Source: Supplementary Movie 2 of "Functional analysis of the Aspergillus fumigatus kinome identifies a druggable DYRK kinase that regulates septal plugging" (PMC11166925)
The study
The authors make a library of barcoded protein kinase deletion mutants of the pathogenic mould Aspergillus fumigatus, test them under stress, and study one kinase, YakA, and 1-ECBC, a beta-carboline compound reported to inhibit the related kinase in Candida albicans.

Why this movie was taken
It follows living hyphae of a strain expressing YakA-GFP, kept under constant iron limitation, after 1-ECBC is added (500 µM in the methods). This file is the bright-field (transmitted light) view, a single grey panel; GFP is not shown here but in a companion movie of the green channel. Hyphae were grown in liquid medium in an imaging chamber and imaged at 37 °C on a confocal microscope with a 63x water immersion objective. The paper says hyphae were followed for one hour after addition; there is no clock in the frames and the frame interval is not stated (342 frames). Scale bar 8 µm.

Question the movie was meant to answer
What, if anything, happens to the hyphae and their surroundings in the hour after 1-ECBC is added under iron limitation?

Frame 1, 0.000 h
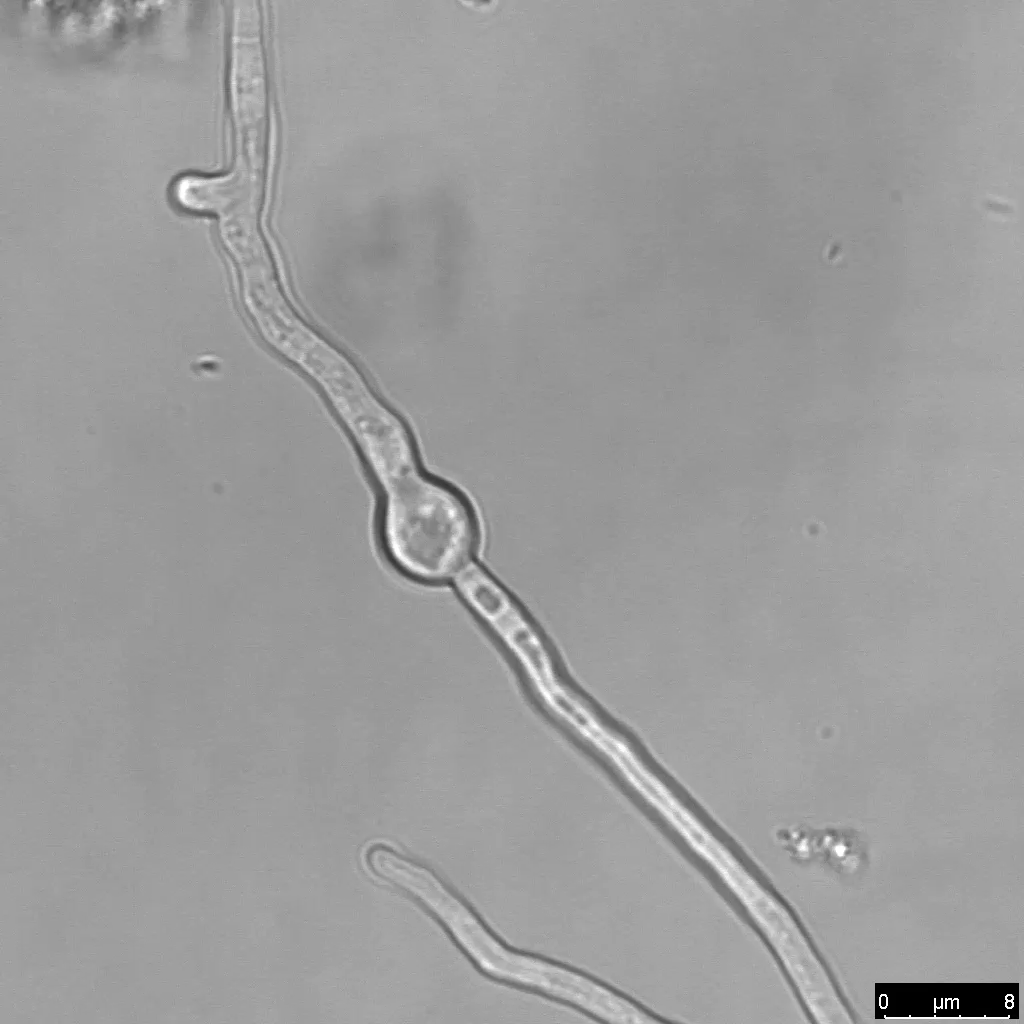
This is a young *Aspergillus fumigatus* germling: a swollen conidium about 6 µm across has sent out germ tubes at opposite sides, and these have become hyphae roughly 3 µm wide. Hyphae normally lengthen only at the tips, where vesicles carried along the cytoskeleton deliver membrane and wall-building enzymes while turgor pushes the soft apex outward. Behind the tips, perforated septa divide the hypha into connected compartments; in *A. fumigatus*, Woronin bodies tethered beside the pores can plug them after injury (PMC5345055).

Iron limitation restricts respiration and other iron-dependent enzymes, and the experiment asks what 1-ECBC, a presumed inhibitor of the kinase YakA, does to cells already under that stress. YakA itself cannot be seen in transmitted light, but the companion fluorescence movie of these same cells shows YakA-GFP spots at three sites: the faint cross-line near the upper hypha's far end, a point midway down that hypha, and the neck joining the conidium to the lower germ tube. These are probably all septa.

The hyphae now look intact, with smooth, continuous outlines and no visible leakage. Rounded inclusions, probably vacuoles, fill much of the germ tube just below the conidium, whereas the upper hypha has finer, granular cytoplasm. The germling's own leading tips lie outside the view, so growth can be judged only at a short, rounded side branch and at a neighbouring hypha's domed tip, and one frame cannot show whether these are extending. Small clumps already lie in the medium, a baseline for judging later material.

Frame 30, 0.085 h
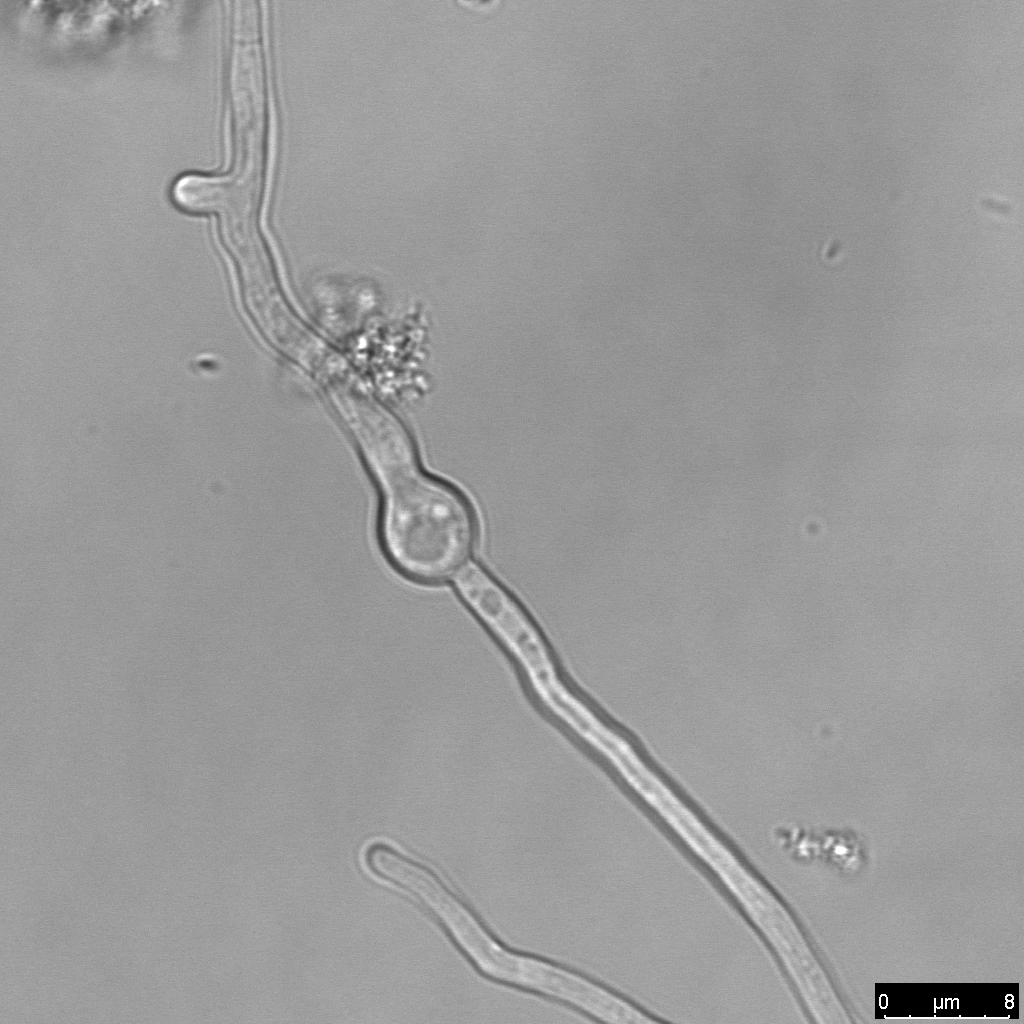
The germling stays intact and internally active through these first five minutes, but neither visible tip advances measurably. *A. fumigatus* hyphae growing well at 37 °C would be expected to gain a micrometre or more in this time, so extension is slow or paused at both the side branch and the neighbouring hypha. Without frames from before addition, iron starvation and 1-ECBC cannot be separated as the cause.

The neighbouring hypha gains something new: a small refractile body, absent at the start, appears at about 0.02 h on the inner side of its bend, close against the wall, and stays there. It could be a lipid droplet, a crystal or a particle on the wall.

Inside the conidium, rounded compartments rearrange around a large, clear-rimmed body, and granules shift in the germ tubes. These are probably vacuoles and other organelles being moved or remodelled, although slight focus changes could exaggerate it.

The granular clump now resting against the upper hypha did not come out of it: it was already a blurred shadow beside the hypha, came into focus as it drifted in, then lodged there by about 0.05 h. The authors describe such material as precipitate, and poorly soluble compound is a plausible source. The wall beneath shows no break.

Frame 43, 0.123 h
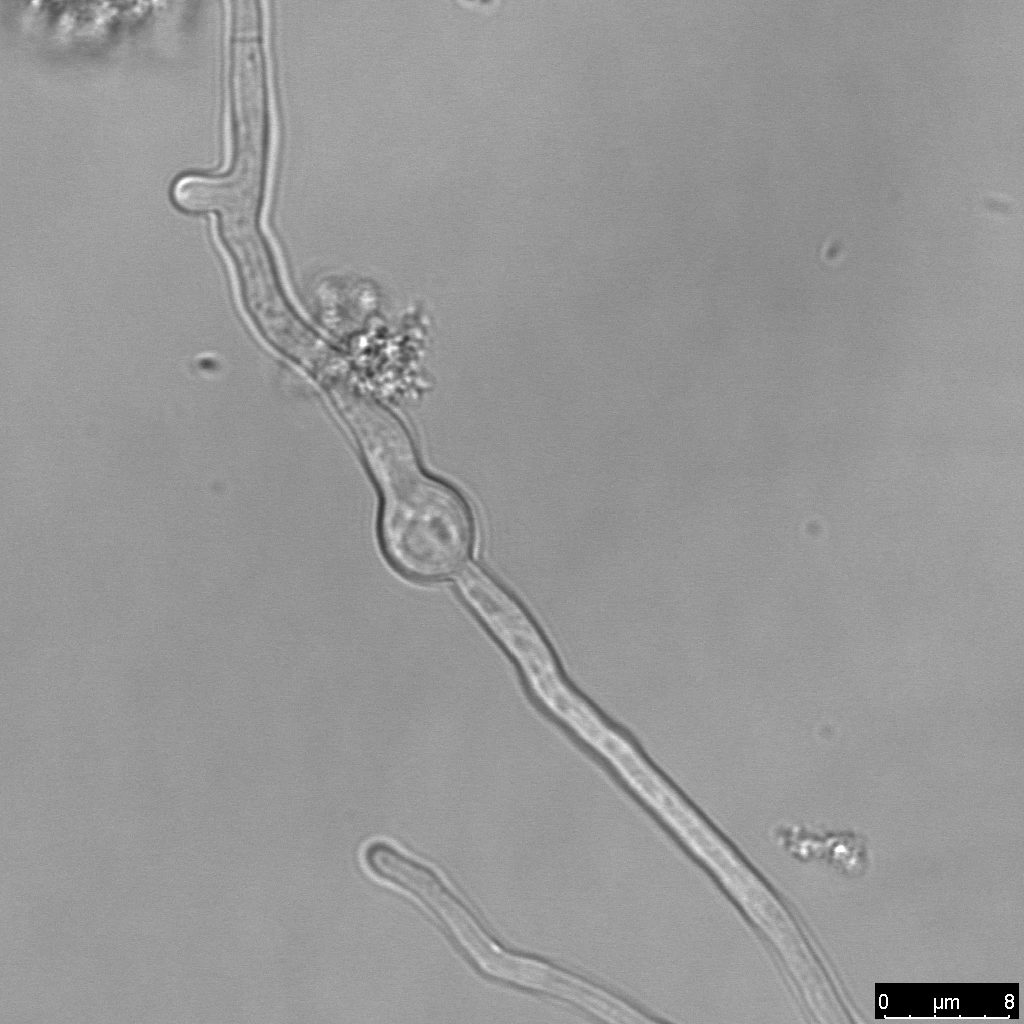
The germling remains internally dynamic over these two minutes, yet neither visible tip advances: the side branch and the neighbouring hypha keep their length and smooth domes, which extends the pause noted earlier. In the germ tube below the conidium, discrete round inclusions shift and give way to a more elongated, irregular pattern, while the large body in the conidium changes outline. These are probably vacuoles, which in filamentous fungi move along the cytoskeleton, fuse and stretch into tubules. If that movement is active, the cell still has ATP to spend and the stall is not metabolic collapse; focus drift and Brownian jostling could account for part of it.

The cross-line in the upper hypha is now sharper, supporting a septum. It lies flat, with no sign of bulging towards a neighbouring compartment that has lost pressure. Walls stay continuous and the attached clump neither grows nor spreads, so nothing suggests leakage yet.

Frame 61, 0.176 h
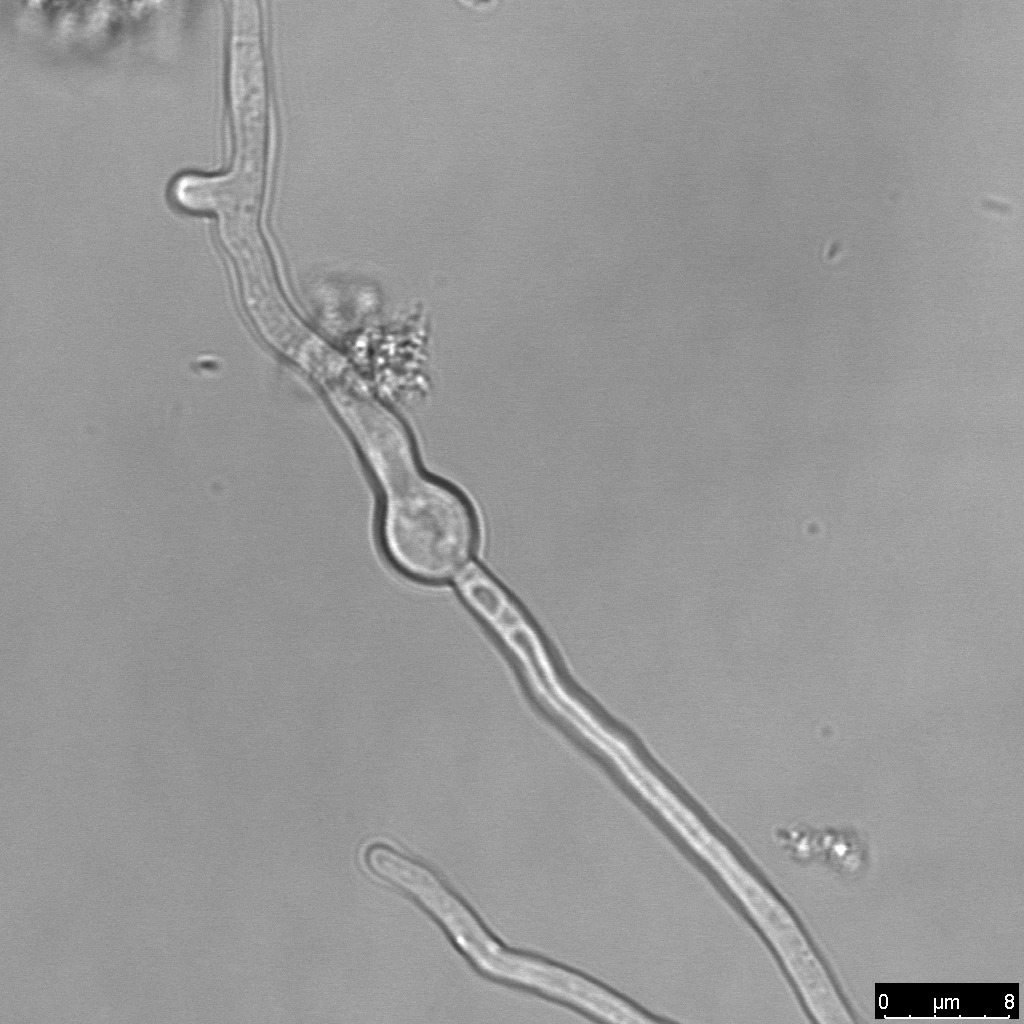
The germling keeps rearranging its interior while the visible tips stay stalled. The large ringed body in the conidium loses its outline within about half a minute, leaving several smaller patches, while oval inclusions become distinct in the germ tube just below the neck. These are probably vacuoles shifting or changing shape. Their return as discrete ovals means the elongated pattern reported earlier was not a lasting conversion to tubules.

A second refractile body forms at the neighbouring hypha's bend, along the wall opposite the first. It is barely visible at about 0.15 h and a clear rod about 1.2 µm long by 0.17 h. Nothing was there at the start in a similar focal plane, so it is new rather than refocused. Its straight shape fits a crystal better than a lipid droplet, but whether it lies inside the cell or on the wall cannot be told.

The stronger edges and brighter core of the germling's lower germ tube at the end should not be read as wall thickening or cytoplasmic condensation: free particles change appearance too, pointing to a focus shift that also sharpens the ovals.

Neither the side branch nor the neighbouring tip lengthens, so the stall continues past ten minutes. Both stay domed, and no cell contents escape, suggesting that the walls and at least some turgor hold.

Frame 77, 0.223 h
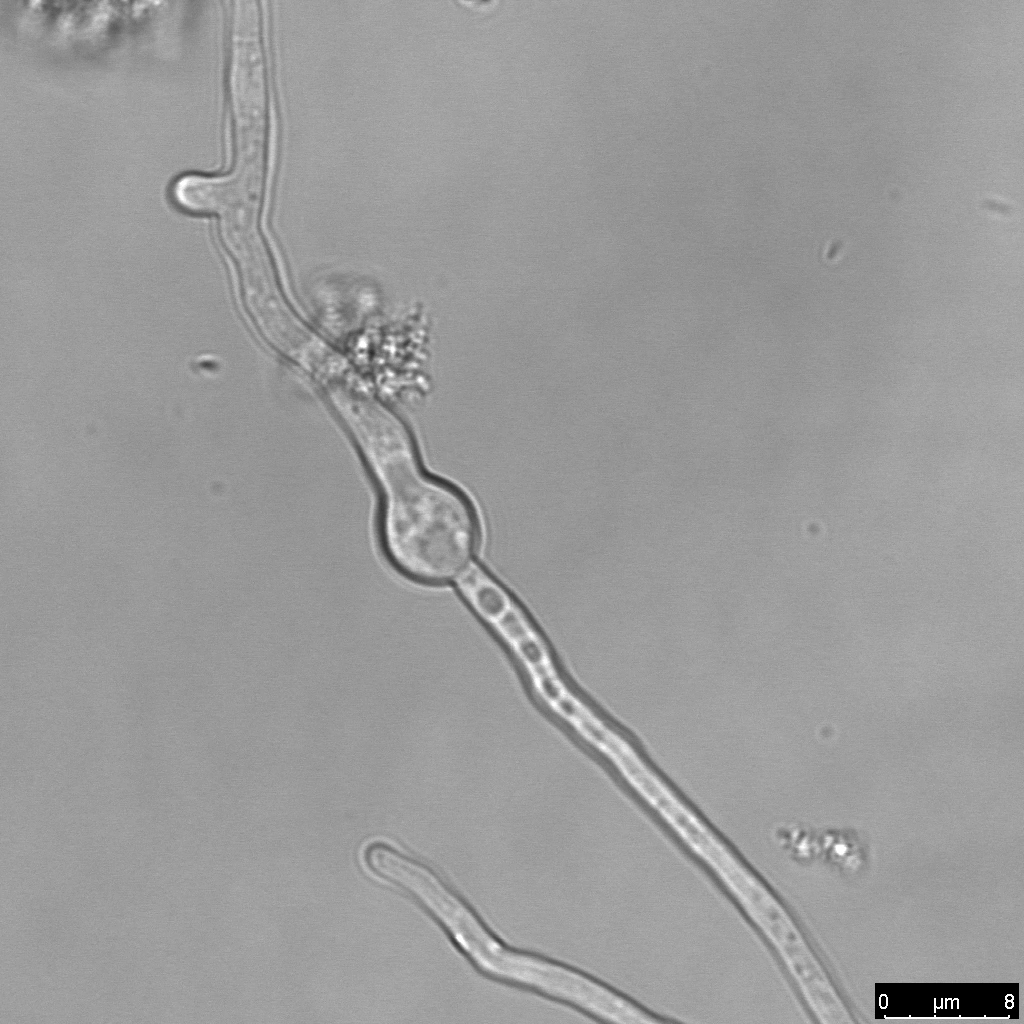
The germ tube below the conidium now holds its contents as separate round bodies in single file, while growth stays stalled. Over under three minutes, two ovals near the neck are joined by a row of smaller bodies further along. Once formed, the row barely moves for the last minute, so this looks more like an ordered arrangement than streaming. These are probably vacuoles, larger near the conidium and smaller away from it. Tubular vacuoles can break into spheres when fission outpaces fusion or when cytoskeletal pulling relaxes, and in yeast, stress can fragment vacuoles. No division is visible here, however, and refocusing probably revealed some bodies already present. Iron limitation or the compound could contribute, but this frame cannot assign a cause.

The conidium becomes mottled with several compartments, in keeping with similar remodelling there. Neither the side branch nor the neighbouring tip lengthens or swells, and walls remain continuous. A loose clump that briefly drifts past comes from the medium, not from either hypha.

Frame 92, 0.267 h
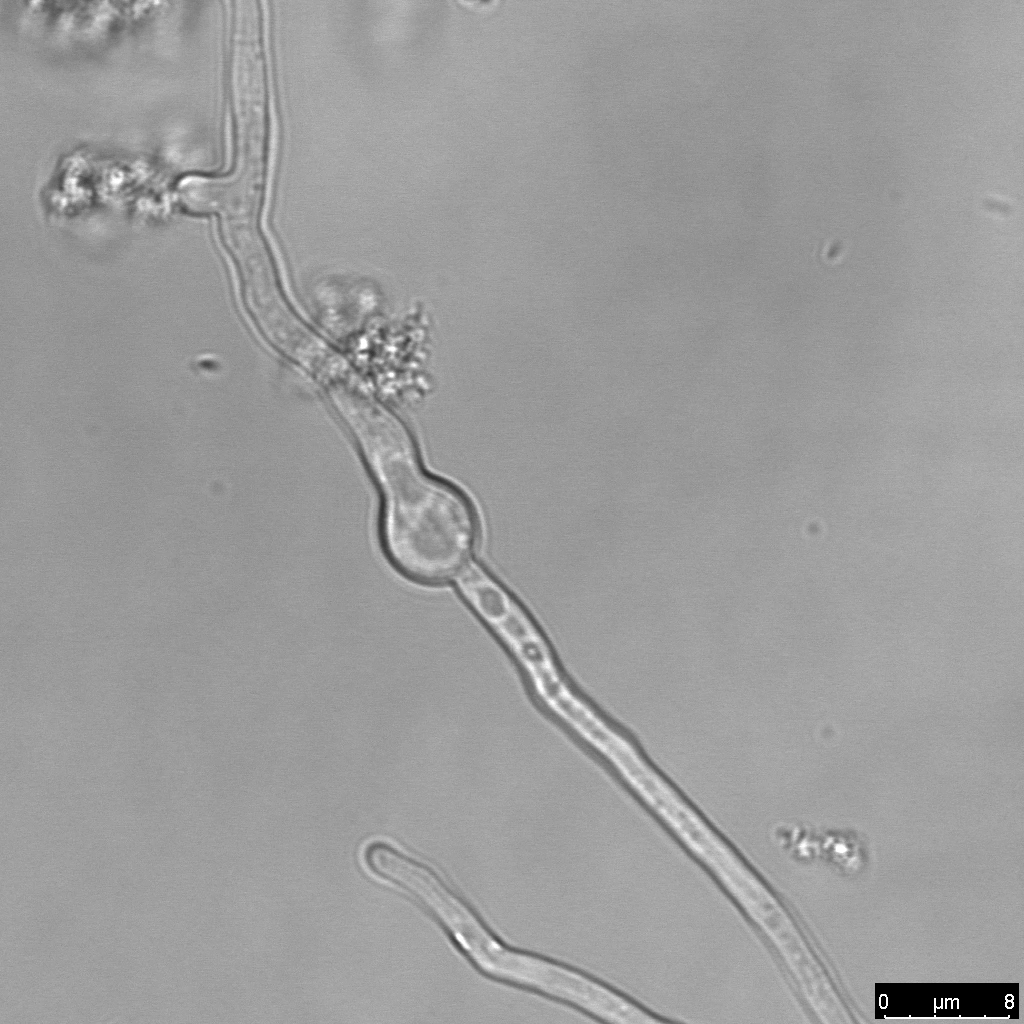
The side branch still neither grows nor leaks, and the material now at its tip was not expelled by it. A blurred aggregate approached from the open medium, reached the dome and came into focus there, all within about 75 seconds. A burst apex would send material outward and usually collapse; this dome keeps its shape and length. The aggregate resembles the clump already lodged on the upper hypha, so precipitated compound or older debris remains likely. Its capture may reflect sticky wall polysaccharide, such as galactosaminogalactan, or chance settling.

Inside the conidium, the mottled compartments give way to one large rounded body, so the earlier break-up was not lasting fragmentation. Vacuoles may have fused or simply moved back into focus. A smooth, rounded zone also appears at the upper neck, perhaps a vacuole pressing into that hypha. In the lower germ tube, ovals near the neck persist while the smaller bodies beyond blur. The neighbouring tip remains stalled, and both refractile bodies at that hypha's bend persist.

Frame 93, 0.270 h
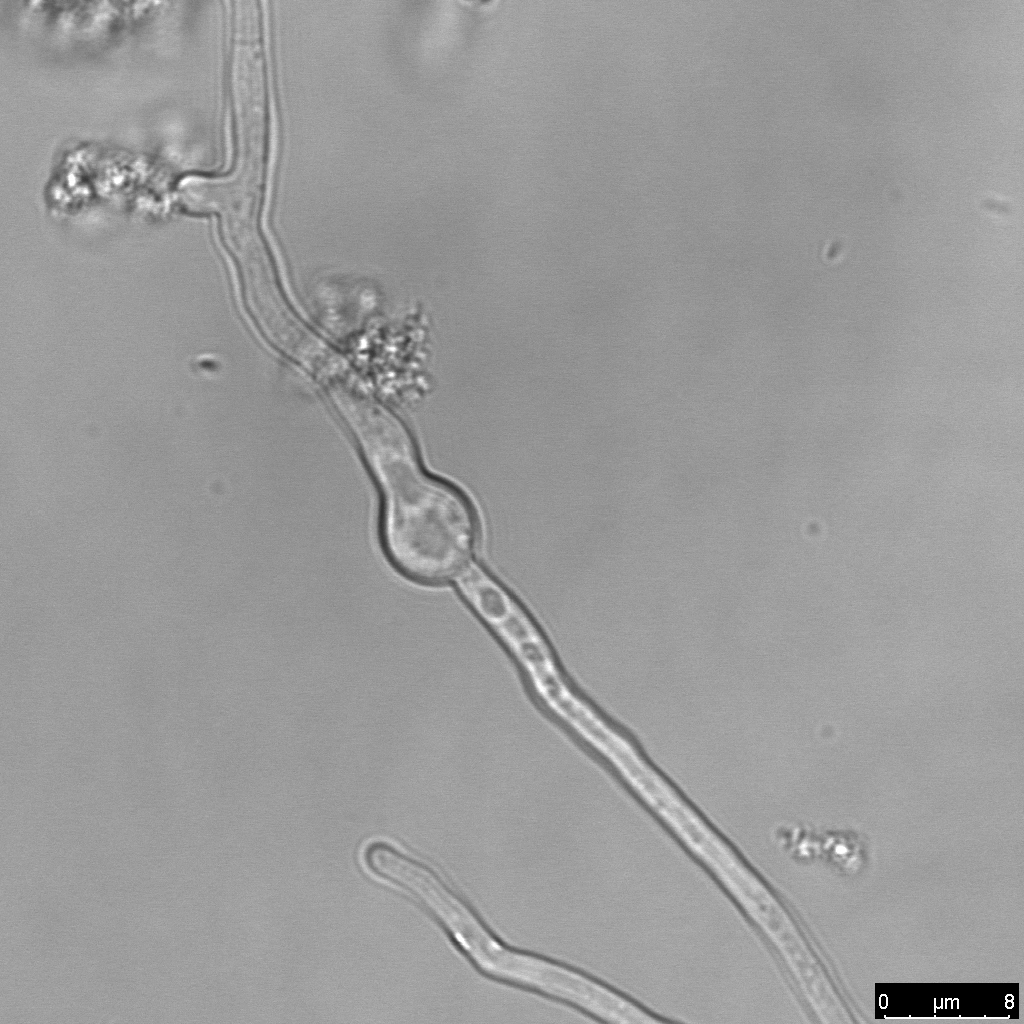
The germling does not visibly change its growth or integrity over these roughly ten seconds, too short an interval for even a healthy tip to advance measurably, so this frame neither strengthens nor weakens the case for a stall. The useful observation is that the aggregate stays at the side branch's apex: its outer end shifts slightly while the end touching the dome holds its place. That fits adhesion to the wall better than a chance pass, though it could simply be resting there. The dome beneath neither collapses nor swells, and nothing streams from it, which supports the view that the material came from the medium.

The large body in the conidium and the smooth zone at the upper neck both persist, so these probable vacuoles are stable on this timescale. Small differences in the conidium's texture and in the row of inclusions below it are within the flicker expected from jostling organelles and slight refocusing.

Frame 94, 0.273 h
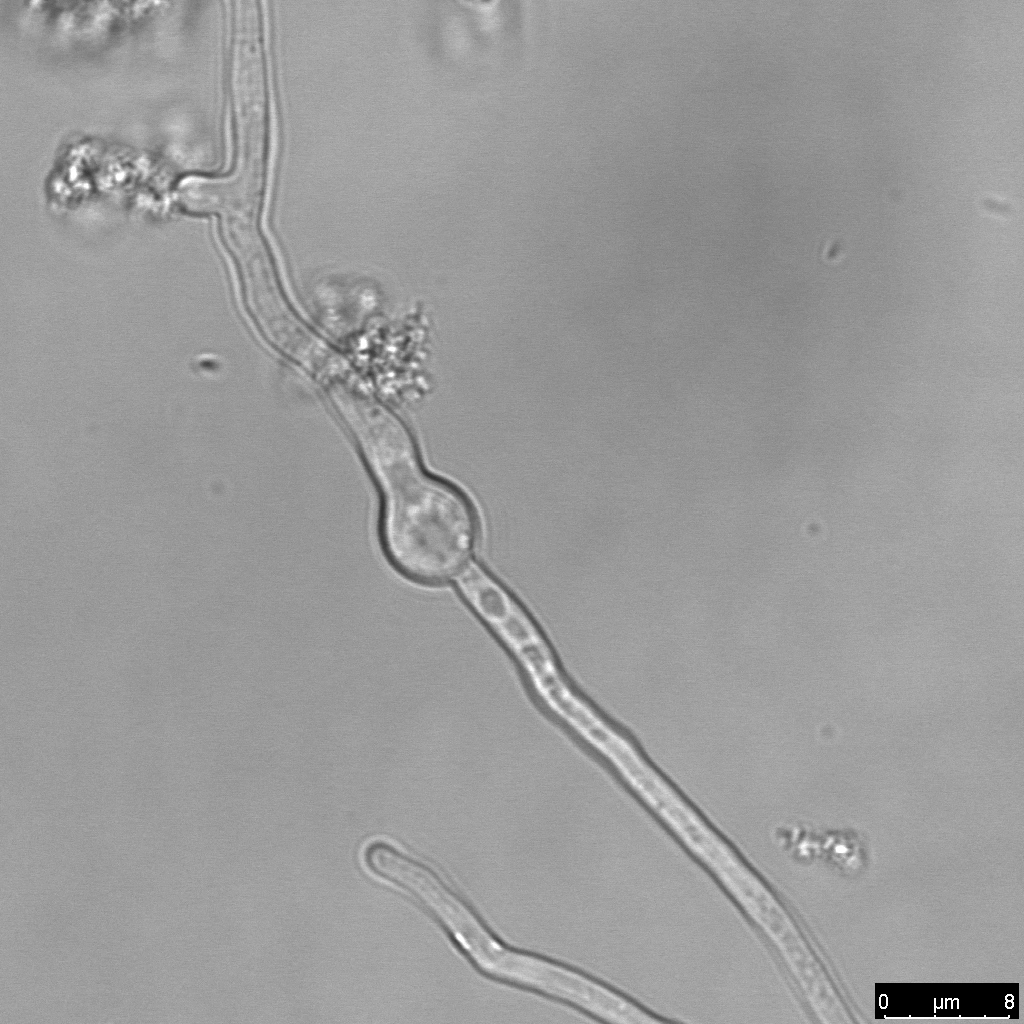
The germling shows no growth, rupture or leakage over these ten seconds, which are too short to test the stall further. The side branch's dome still holds its shape beneath the aggregate, which has stayed against it, and the clump on the upper hypha neither spreads nor sheds material; both fit particles resting on or stuck to intact walls.

The conidium's interior looks slightly more mottled around its large rounded body, while the smooth zone at the upper neck and the ovals in the germ tube below keep their places. These probable vacuoles are therefore not being visibly transported or fragmented on this timescale, and the mottling is within ordinary organelle jostling and focus flicker.

The broad, faint darkening of the medium beside the conidium should not be read as secretion: it has no connection to a hypha or break in the wall, and is probably the shadow of something drifting far out of focus.

